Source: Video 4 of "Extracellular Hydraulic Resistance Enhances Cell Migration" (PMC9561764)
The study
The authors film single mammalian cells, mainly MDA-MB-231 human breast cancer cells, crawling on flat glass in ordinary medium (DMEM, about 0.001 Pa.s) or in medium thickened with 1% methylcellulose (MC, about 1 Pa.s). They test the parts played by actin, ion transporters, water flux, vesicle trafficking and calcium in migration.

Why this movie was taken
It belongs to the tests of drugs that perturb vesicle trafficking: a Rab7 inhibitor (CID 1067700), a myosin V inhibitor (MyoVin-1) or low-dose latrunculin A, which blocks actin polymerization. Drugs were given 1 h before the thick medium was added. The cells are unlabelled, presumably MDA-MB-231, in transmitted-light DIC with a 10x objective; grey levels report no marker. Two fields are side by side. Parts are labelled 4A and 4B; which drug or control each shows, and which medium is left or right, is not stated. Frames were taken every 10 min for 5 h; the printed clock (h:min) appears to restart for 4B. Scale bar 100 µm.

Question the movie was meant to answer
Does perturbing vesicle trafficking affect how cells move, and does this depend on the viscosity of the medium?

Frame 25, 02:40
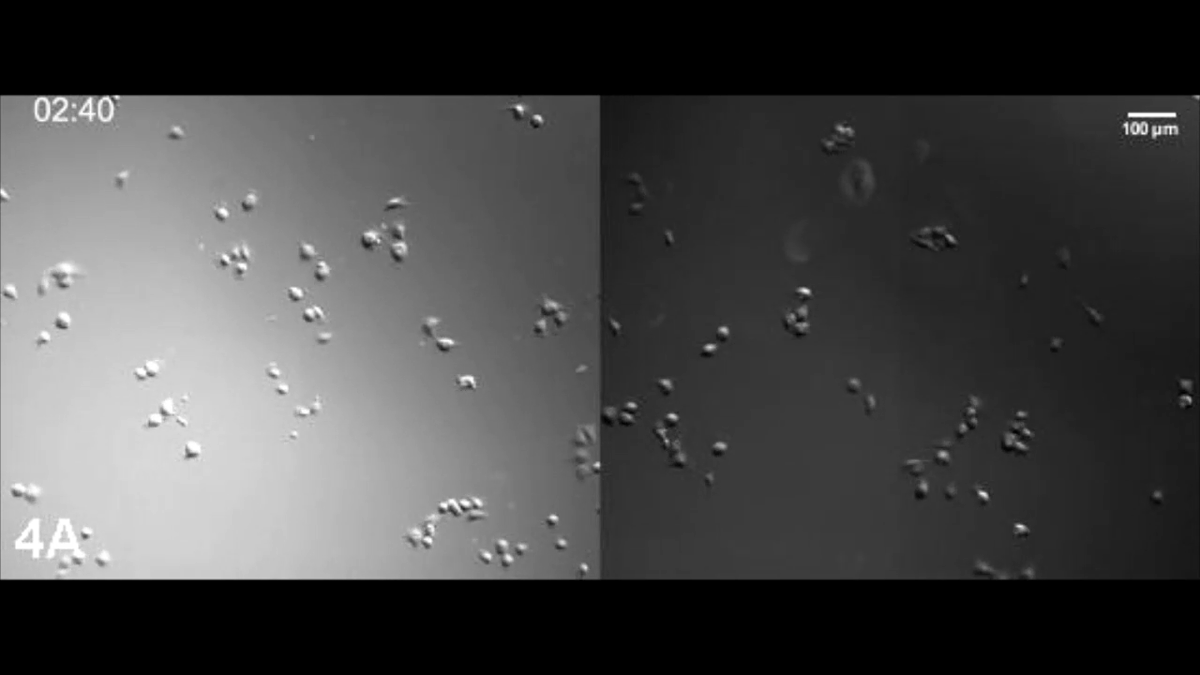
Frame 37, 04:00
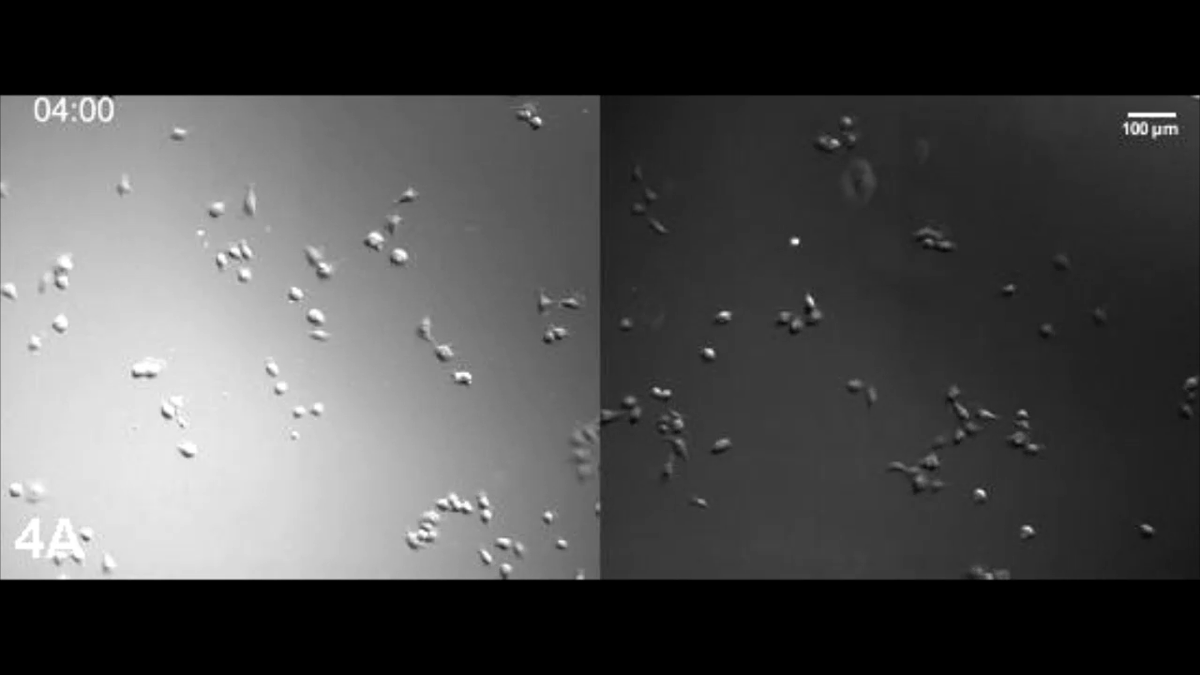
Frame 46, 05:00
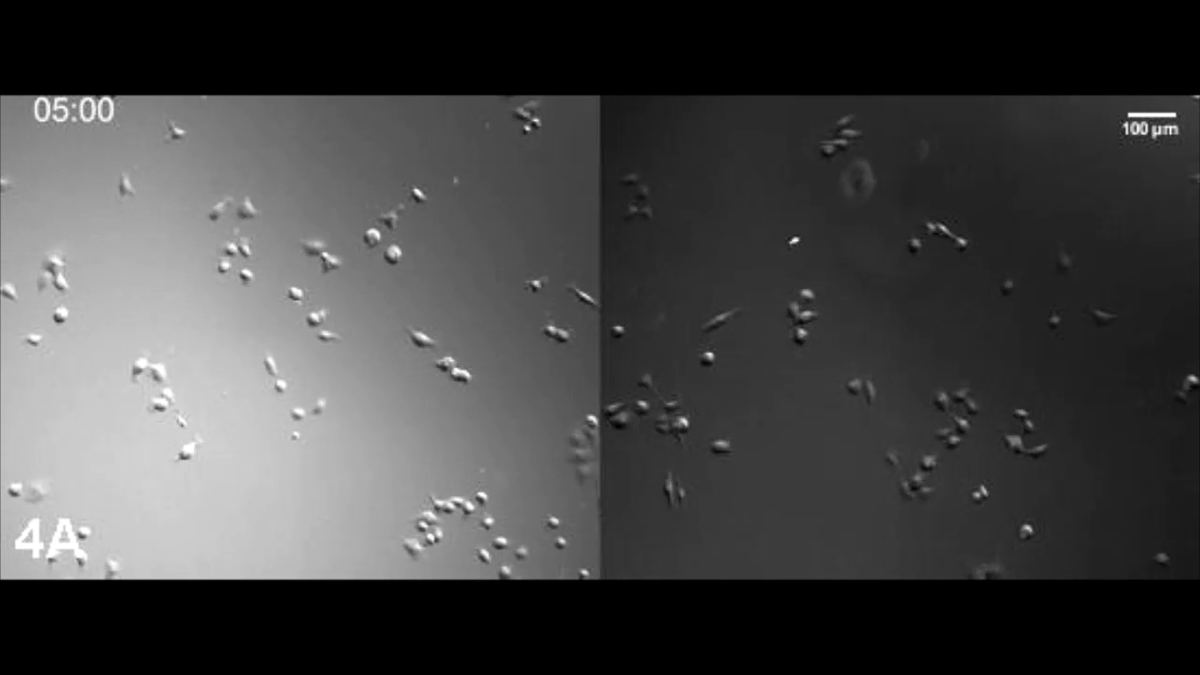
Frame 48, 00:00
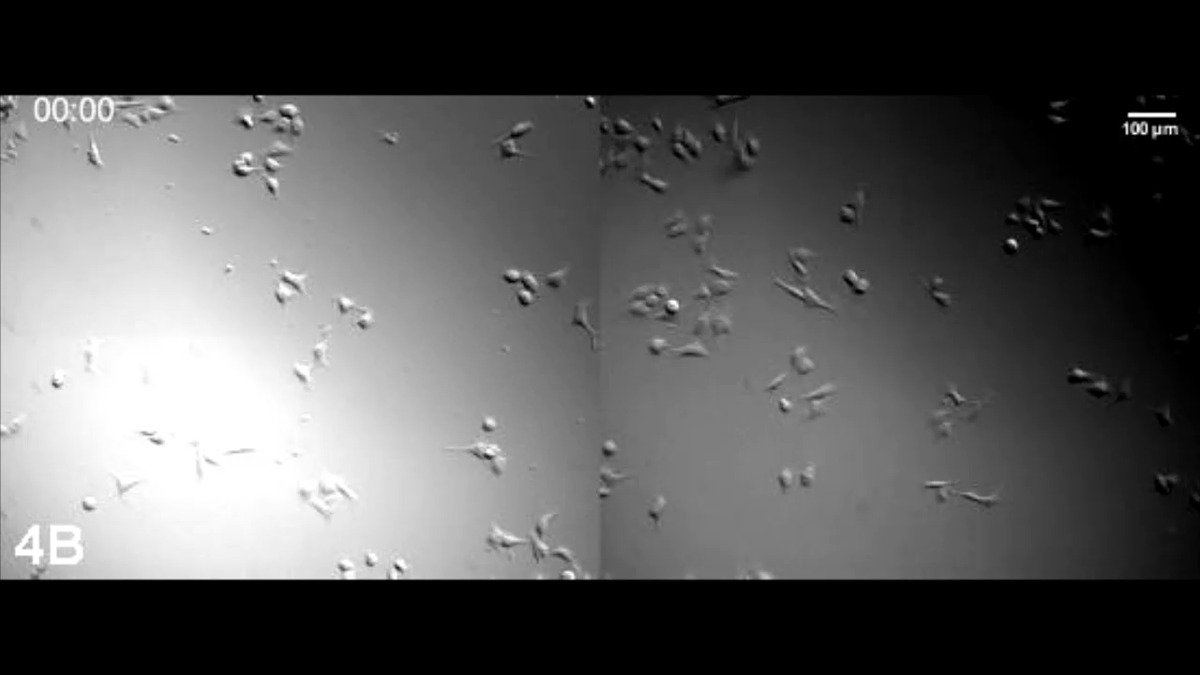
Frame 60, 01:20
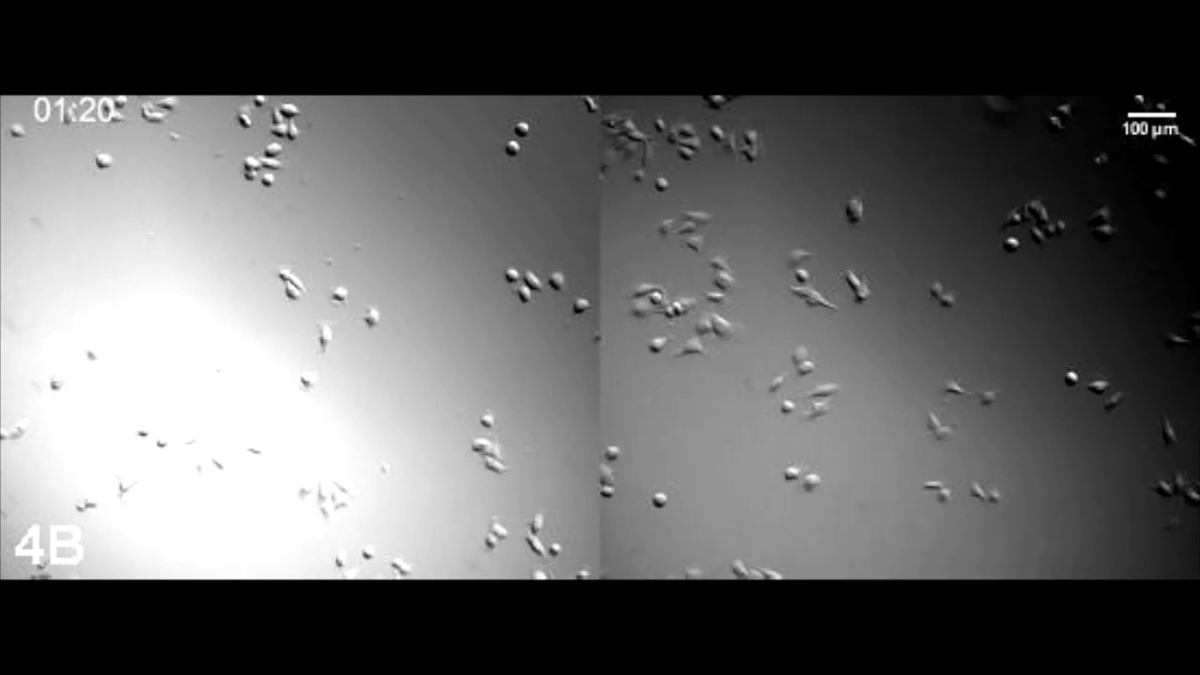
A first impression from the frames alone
Slowly focusing suspended bodies may reveal that the right-hand medium is the thick one. Seen: in 4A right, a faint, blurred body lies almost in place from about 02:40 and becomes a compact bright spot by 04:00. In 4B right, a faint body becomes a bright spot by about 01:40, and another blurred disc near the top edge shifts slowly from about 02:40, with a bright spot close to its last position at 05:00. Neighbouring cells keep their focus, so focus drift is an unlikely cause. Left-hand specks instead tend to come and go between frames. Established: Stokes settling and drift slow in proportion to viscosity, about a thousandfold from 0.001 to 1 Pa.s. A cell-sized body should settle in seconds to minutes in ordinary medium, but only by tens of micrometres per hour at 1 Pa.s, for a typical cell density. Inference: floating debris may act as an internal viscometer, making the right-hand medium the thick one in both parts. Then the 4A cells travel farther in thick medium and the 4B cells do not, which would bear directly on the question. The identity of each body is uncertain.

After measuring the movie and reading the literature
Slowly sinking debris reveals the thick medium
Out-of-focus particles that take hours to sharpen, as if sinking, appear only in thick-medium fields (5 of 7, against 0 of 7 ordinary-medium fields), so they correctly show that the right side of this cancer-cell movie is the thick one, as its caption states.

What could not be tested comes first. There was no bead calibration, z-stack or unseen-label scoring, and automatic detection was unreliable: a strict detector missed known bodies in three fields and a relaxed one missed those in 4B. What the bodies are is unknown.

Seen: four bodies in the right-hand fields begin as faint, wide blurs and sharpen into compact objects, one in 4A and three in 4B. Two were measured. The 4A body narrows from about 80 µm to 15.6 µm by 04:00 and then stays put; a 4B disc narrows from 73 to 11 µm between 03:00 and 05:00. A dust ring stays constant after the first frame and 4A cell sharpness varies by 4%. In 4B sharpness rises 29%, but bodies reach focus at different times, which focus drift cannot easily produce.

Across the four movies, 5 of 7 methylcellulose fields contain such bodies: eight in all, six reaching focus. Of the other two, 3B is equivocal and 3A has none convincing. In 7 DMEM fields none was found; all 31 flagged candidates were viewed and rejected, the closest being a small object crawling between cells. Raw candidate counts, 31 against 40, hardly differ, so the contrast depends on inspection. Single-frame specks are commoner on the DMEM side in six of seven pairs, with 3A against, after a filter chosen post hoc.

Inferred: bodies sinking through thick medium. With an assumed aperture of 0.3-0.45, two bodies descend about 40-80 µm per hour; cell-like size and density then give about 0.2-1 Pa.s. Fig. 1A lists 0.001 for DMEM and 1 for 1% methylcellulose. This is an order of magnitude only.

The reader's inference is right, and already printed: the supplement states DMEM left and 1% methylcellulose right, DMSO in 4A and Rab7 inhibitor in 4B. My tracking agrees in direction with Fig. 4A: 47 tracks in 4A right average 32.2 µm/h against 23.4 for 56 on the left (p = 0.0003), while 4B shows no difference, 23.7 (50 tracks) against 24.4 (35), p = 0.64. These are single fields, tracks are not independent, and a null in 35-50 tracks does not prove equality.

The nearest paper opened, PMC7026440, measures cells and beads settling in fluids of different viscosity. What remains is a practical hint: stray debris can check a movie's medium label, in most but not all fields.

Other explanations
Focus drift (about 3%): 4B right does change sharpness by 29%, but four bodies reach focus at different times while cells stay recognisable, and 4A sharpness is steady.

Optical dust (under 1%): present (4A ring, SM5-top-left discs), but fixed and not shrinking.

Attached cells rounding (about 2%): explains most relaxed-detector candidates viewed, including all 5 it flagged in 4B right, but not smooth 70-80 µm discs on cell-free glass.

Nearly neutrally buoyant debris in ordinary medium (about 2%): contradicted for these fields by the caption.

Methylcellulose gel lumps instead of cells: not excluded as identity; would still mark the thick side.

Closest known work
PMC7026440 (opened, passages): nearest. Microspheres and red cells settling in silicone oils of different viscosity, depth by holographic refocusing. Same: settling speed set by viscosity. Differs: designed measurement in oil, not incidental bodies in a culture movie. Left as new: only the practical use of stray debris as an in-well check.

PMC9561764 (source, opened): same movies, sides and speeds; no mention found of sinking bodies.

PMC9646524 (opened, passages): MDA-MB-231 cells move faster in methylcellulose (up to 8 cP); beads used to confirm viscous medium enters channels; no settling measurement in passages read.

PMC3873053 (abstract only): particle sinking speeds by video, near Stokes' law for beads.

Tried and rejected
First blob tracker was swamped by crop edges and cells. Strict detector: 0 brightening blobs in 7 DMEM fields, 6 tracks in 3 MC fields, but it missed known bodies in 4A, 4B and SM1. Relaxed detector: 31 candidates in DMEM and 40 in MC, so raw counts hardly differ between media; most viewed were cells. All 31 DMEM candidates were viewed, but only about 17 of the 40 MC ones, so MC is if anything under-searched.

Specks: the first count gave more on the right in 4B and 3A; limiting the grey range reversed 4B but not 3A (0 left, 27 right). That choice was made after seeing the first result, so specks are weak support. In SM1 and SM5 left many specks form chains that drift slowly, so not all thin-medium specks vanish in one frame.

Gaussian and centroid fits of the SM5 disc failed; a disc fit from hand-read positions replaced them, with a 106 µm ceiling. The 3A stack includes one stray 3B frame at its end.

